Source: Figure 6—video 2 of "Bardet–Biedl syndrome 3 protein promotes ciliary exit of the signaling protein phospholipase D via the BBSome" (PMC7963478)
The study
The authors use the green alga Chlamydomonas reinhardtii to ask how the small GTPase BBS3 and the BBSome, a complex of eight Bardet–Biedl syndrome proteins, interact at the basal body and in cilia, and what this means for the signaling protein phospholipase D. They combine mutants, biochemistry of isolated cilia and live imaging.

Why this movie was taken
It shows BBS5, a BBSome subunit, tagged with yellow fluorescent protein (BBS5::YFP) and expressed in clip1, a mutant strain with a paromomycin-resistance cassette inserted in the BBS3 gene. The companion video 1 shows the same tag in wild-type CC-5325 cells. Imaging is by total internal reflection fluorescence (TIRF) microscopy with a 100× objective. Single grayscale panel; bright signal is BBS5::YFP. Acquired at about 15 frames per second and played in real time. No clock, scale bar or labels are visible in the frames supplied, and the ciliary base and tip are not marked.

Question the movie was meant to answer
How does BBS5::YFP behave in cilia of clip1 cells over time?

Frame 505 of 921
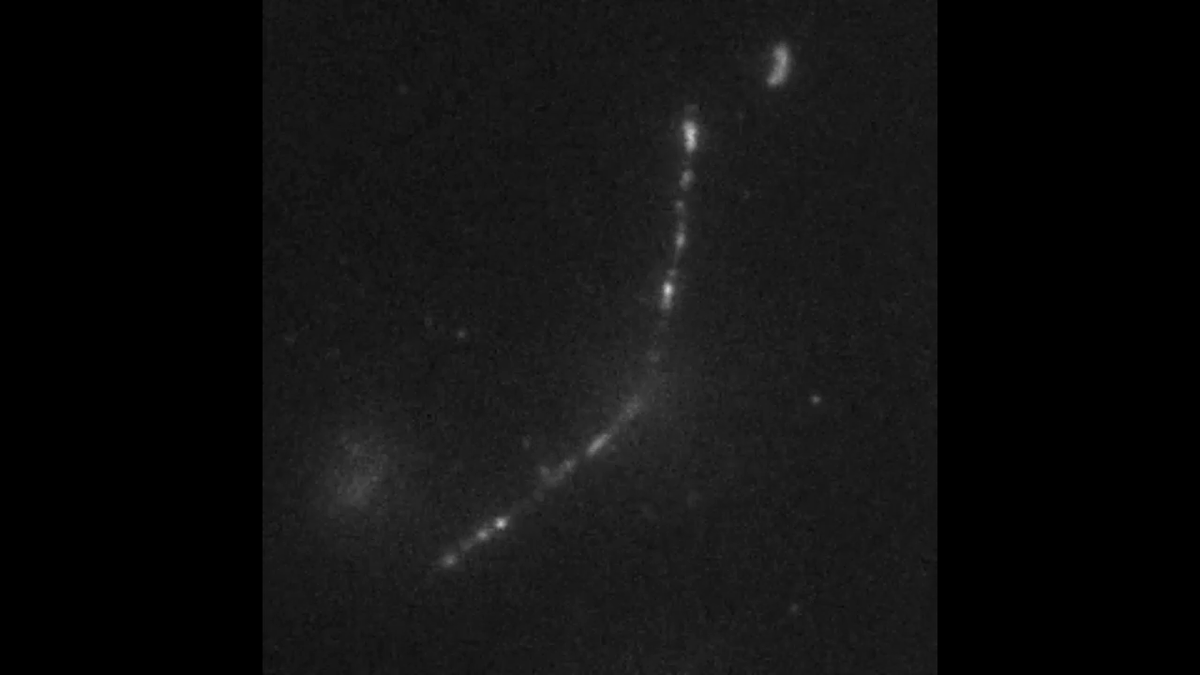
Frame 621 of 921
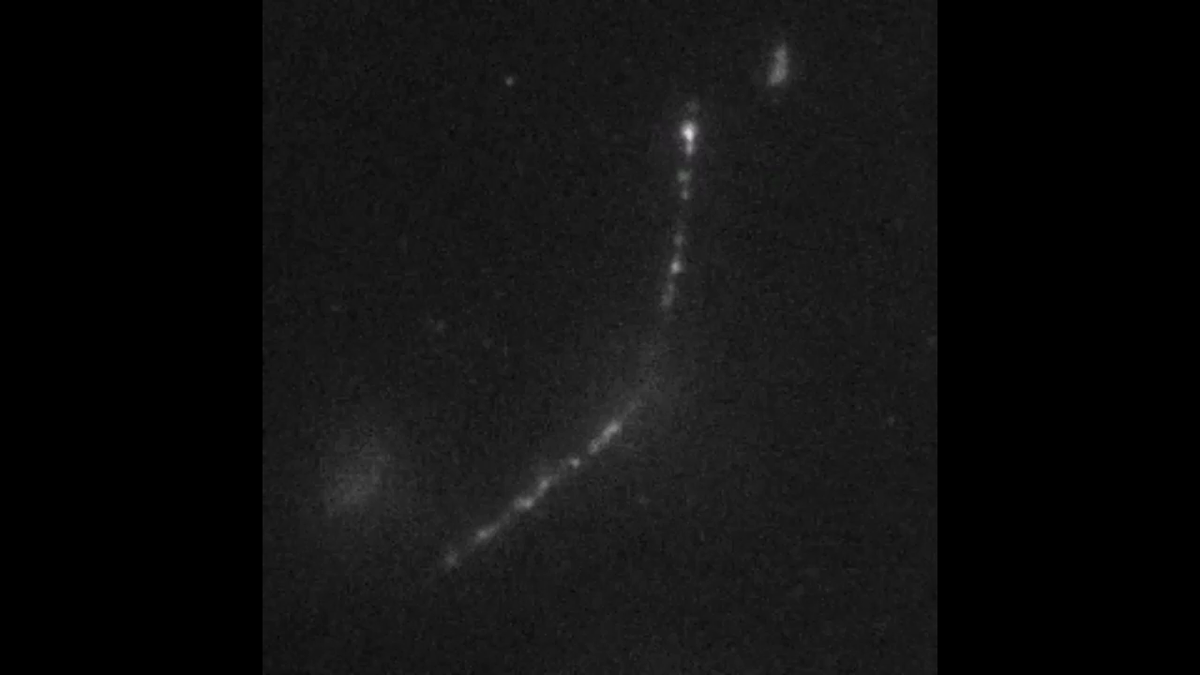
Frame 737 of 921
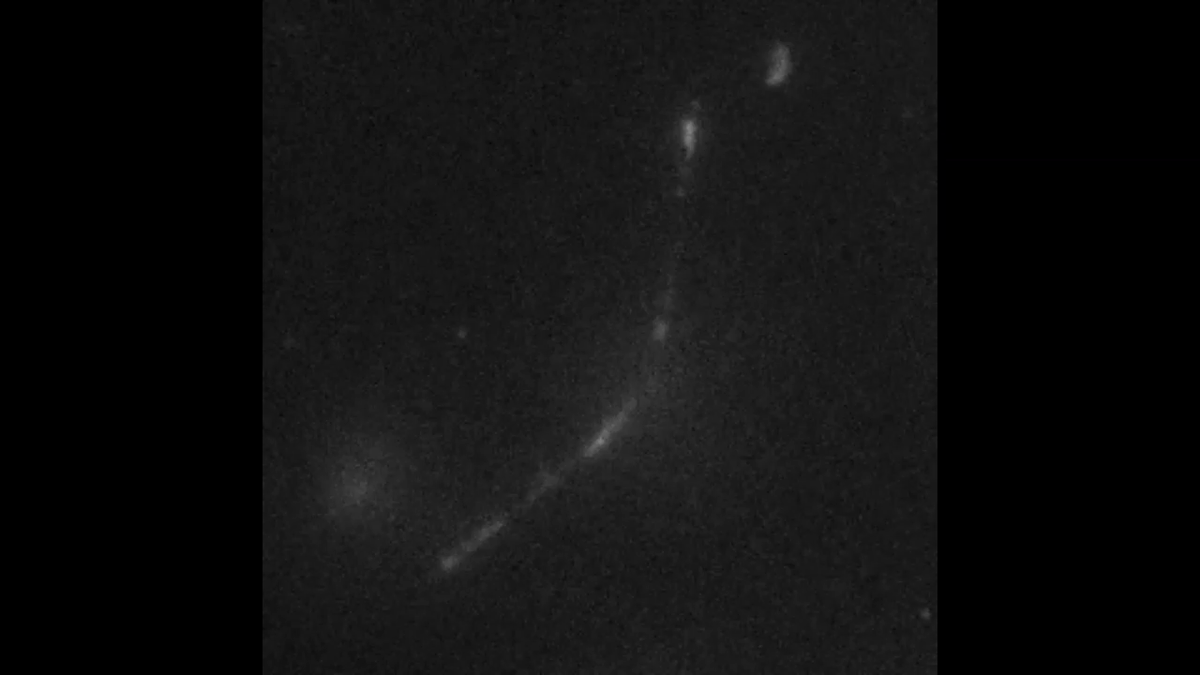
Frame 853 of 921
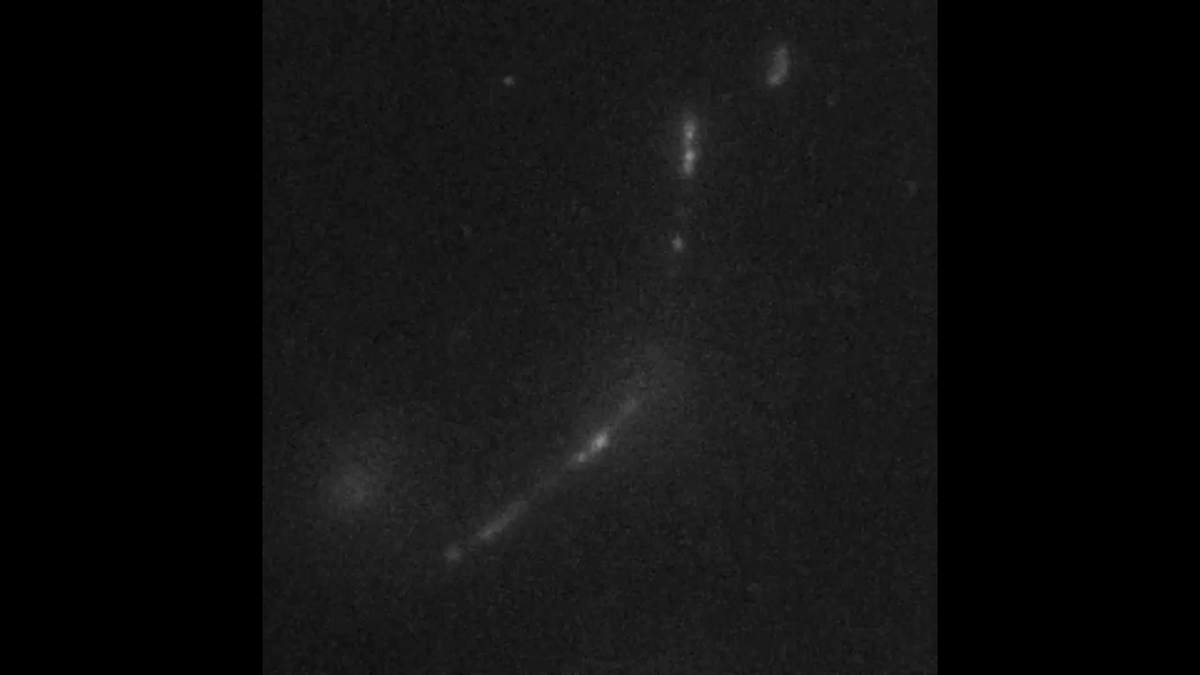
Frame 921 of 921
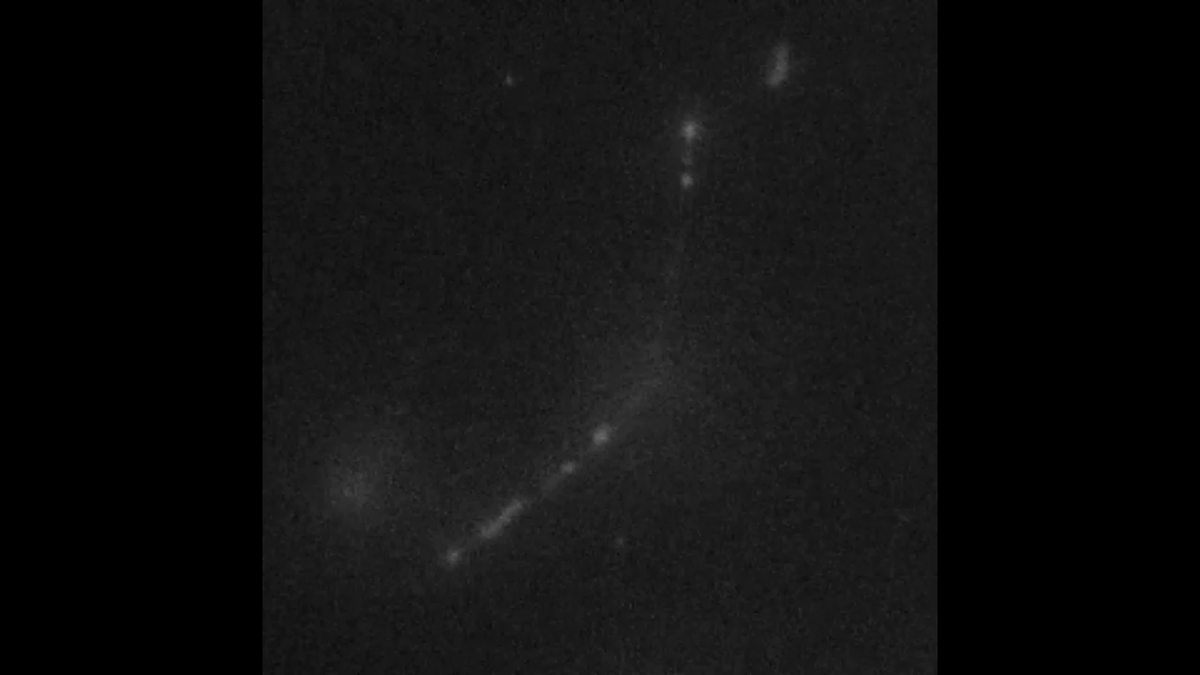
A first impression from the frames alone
One compact BBS5::YFP cluster resolves into a row of beads that then move at different rates. At frame 763 there is a single bright compact cluster near the bend. By 789 it is three closely spaced beads in line, and by 815 the leading pair has drawn ahead of the rear bead. By 842-853 the front beads lie beside the tip pool and the rear bead is almost stationary near mid-arm (frames 842-868) before it fades or moves on. A single train on one doublet would be expected to keep its order and spacing. The separation therefore suggests either several trains loaded together on different doublets, or BBSomes dropping from a train and re-attaching. Pausing and reattachment could be an effect of losing BBS3, but one event cannot show that.

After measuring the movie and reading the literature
Merged BBSome spot separates; one bead lags, stalls
In one algal cell lacking normal BBS3, a bright spot moving out along a cilium separates into three beads, two of which reach the tip while the third falls behind and stops for about a second; the one control cell examined shows a similar separation and stall, so loss of BBS3 is not needed to explain it.

The BBSome is a cargo adaptor that rides on intraflagellar transport (IFT) trains. In this one clip1 cilium, which lacks normal BBS3, a compact BBS5::YFP spot enters at about frame 711, slows just beyond the bend and resolves into three beads. The first reader's description is right. Two beads continue to the tip at 1.99 and 1.85 um/s, the paper's normal anterograde speed. The third creeps, moves, creeps again and stands still for about 1.1 s (frames 841-875), after which a bead of similar brightness leaves the same place at 1.75 um/s. The children's summed signal equals the parent's at first and later falls by about a quarter, in uneven illumination.

Why they separate cannot be settled here, because there is no IFT marker and only one such event in this cilium was followed. Sideways position gives one clue. The front and middle beads follow a line used by three earlier trains, and the rear bead lies 80-110 nm to one side, more than stage drift explains. That favours trains on different doublets that travelled together until one was held up. Other measurements go against it. The parent spot is not tilted as two lanes would predict. The middle bead, although in the front lane, seems to have slowed with the rear one. In the wild-type event the two parts are not clearly in different lanes, so the lane difference holds in 1 of 2 events. The bead leaving the stall site first appears in the front lane. I therefore put separate trains at about 50%, one train breaking up at 25%, and detachment with re-attachment at 15%.

Is it an effect of BBS3 loss? The single wild-type movie opened argues that it need not be. There a bright trailer falls behind a leader, almost stalls for about 2.5 s and resumes at 1.60 um/s, although the leader's origin is read from the kymograph and not secured by flux. The recordings are not duplicates. One cell per strain cannot compare rates.

The source paper gives mean speeds and frequencies. Its clip1 kymogram covers file frames ~165-499, so this event is not plotted, and the passages read do not mention such events. Train stalls are known: Chlamydomonas trains pause when membrane glycoproteins stick to glass (PMC3679542), and adhesion increases stalling in Leishmania (PMC11148470). Adhesion is a natural but untested cause here.

Conclusion: a real, well-resolved event, not found in the paper, best filed as a new case of known train behaviour. What is new is the BBS5 marker and the separation of a merged spot. Two-colour imaging of BBS5 and an IFT-B protein over many trains would decide whether cargo or whole trains separate.

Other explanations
1. One train on one doublet breaks into pieces (about 25%). For: brightness adds up at first; front and middle beads share a lane; the middle and rear beads both seem to slow; no parent tilt. Against: the rear bead is laterally displaced.
2. BBSomes detach and re-attach to another train (about 15%). For: slow-fast-slow-still course of the rear bead; resumed bead in the front lane at 120-140 px. Against: the bead stays compact and still to within a pixel, which free membrane diffusion would not give; no passing train is seen collecting it; the resumed bead is back at -0.30 at 100-120 px.
3. Encounter with a retrograde train as the trigger (about 10%; could act together with the main reading). For: a faint retrograde track nears the parent at ~frame 740, just before it slows, and one crosses the wild-type cluster at ~745, 2 of 2 events. Against: crossings are common; in published wild-type cells opposite trains use different tubules. Chance rate of crossings was not measured.
4. Effect of losing BBS3. Not supported: a similar stall occurs in 1 of 1 wild-type cells. Rates per strain are untested.
5. Focus, drift, returning cluster or splice. Unlikely: raw frames show discrete beads, drift is small and mostly along the arm, the bead never runs back, no jump between frames.

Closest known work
Nearest: PMC3679542 (opened, passages read), Chlamydomonas IFT20/27-GFP: IFT trains pause transiently through adhesion of membrane glycoproteins to glass; anterograde pauses are rare (~0.02/s per cell). Same: mid-shaft stalls in adhered cilia. Left as new: the marker (BBS5) and a merged spot separating as one bead stalls.
PMC11148470 (opened, passages read), Leishmania: adhesion to a slide increases stalling, with kymographs. Differs: organism and marker.
PMC11770126 (opened, passages read), Chlamydomonas VashL: stop-and-go after crossings with opposite trains; wild type mostly uninterrupted. Differs: mutant-dependent, IFT46 marker.
PMC5662288 (opened, passages read): trains split at the tip; pauses and reversals before the tip very rare. Differs: place.
PMC5703605 (opened, passages read): BBS2-GFP kymographs with normal speeds; no splitting in the passages read.
PMC4015504 (opened, passages read): review suggesting that some doublets serve as specific tracks.
No open-access title or abstract found described a BBSome cluster separating in mid-shaft; full texts outside these were not searched.

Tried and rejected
Parent width as proof of a composite: other trains span 3.6-8.3 px at the same place; two-Gaussian fits were favoured in most parent frames but not at 743 and 759, and the fit is flexible. Parent tilt: no support, sign opposite to prediction. Parent brightening at ~745-750 as cargo gained from a retrograde train: other trains also brighten on leaving the base. Fixed obstacle at the stall site: static signal is high at 140-165 px early on, but it lies at +1.5 px laterally, not in the rear bead's lane. Same recording for both strains: rejected. Lane difference in wild type: not clear. A faint inward track leaving the stall site at ~880-892: too weak to claim partial reversal. Stall rates per strain: not counted, one cell each and crowded kymographs.

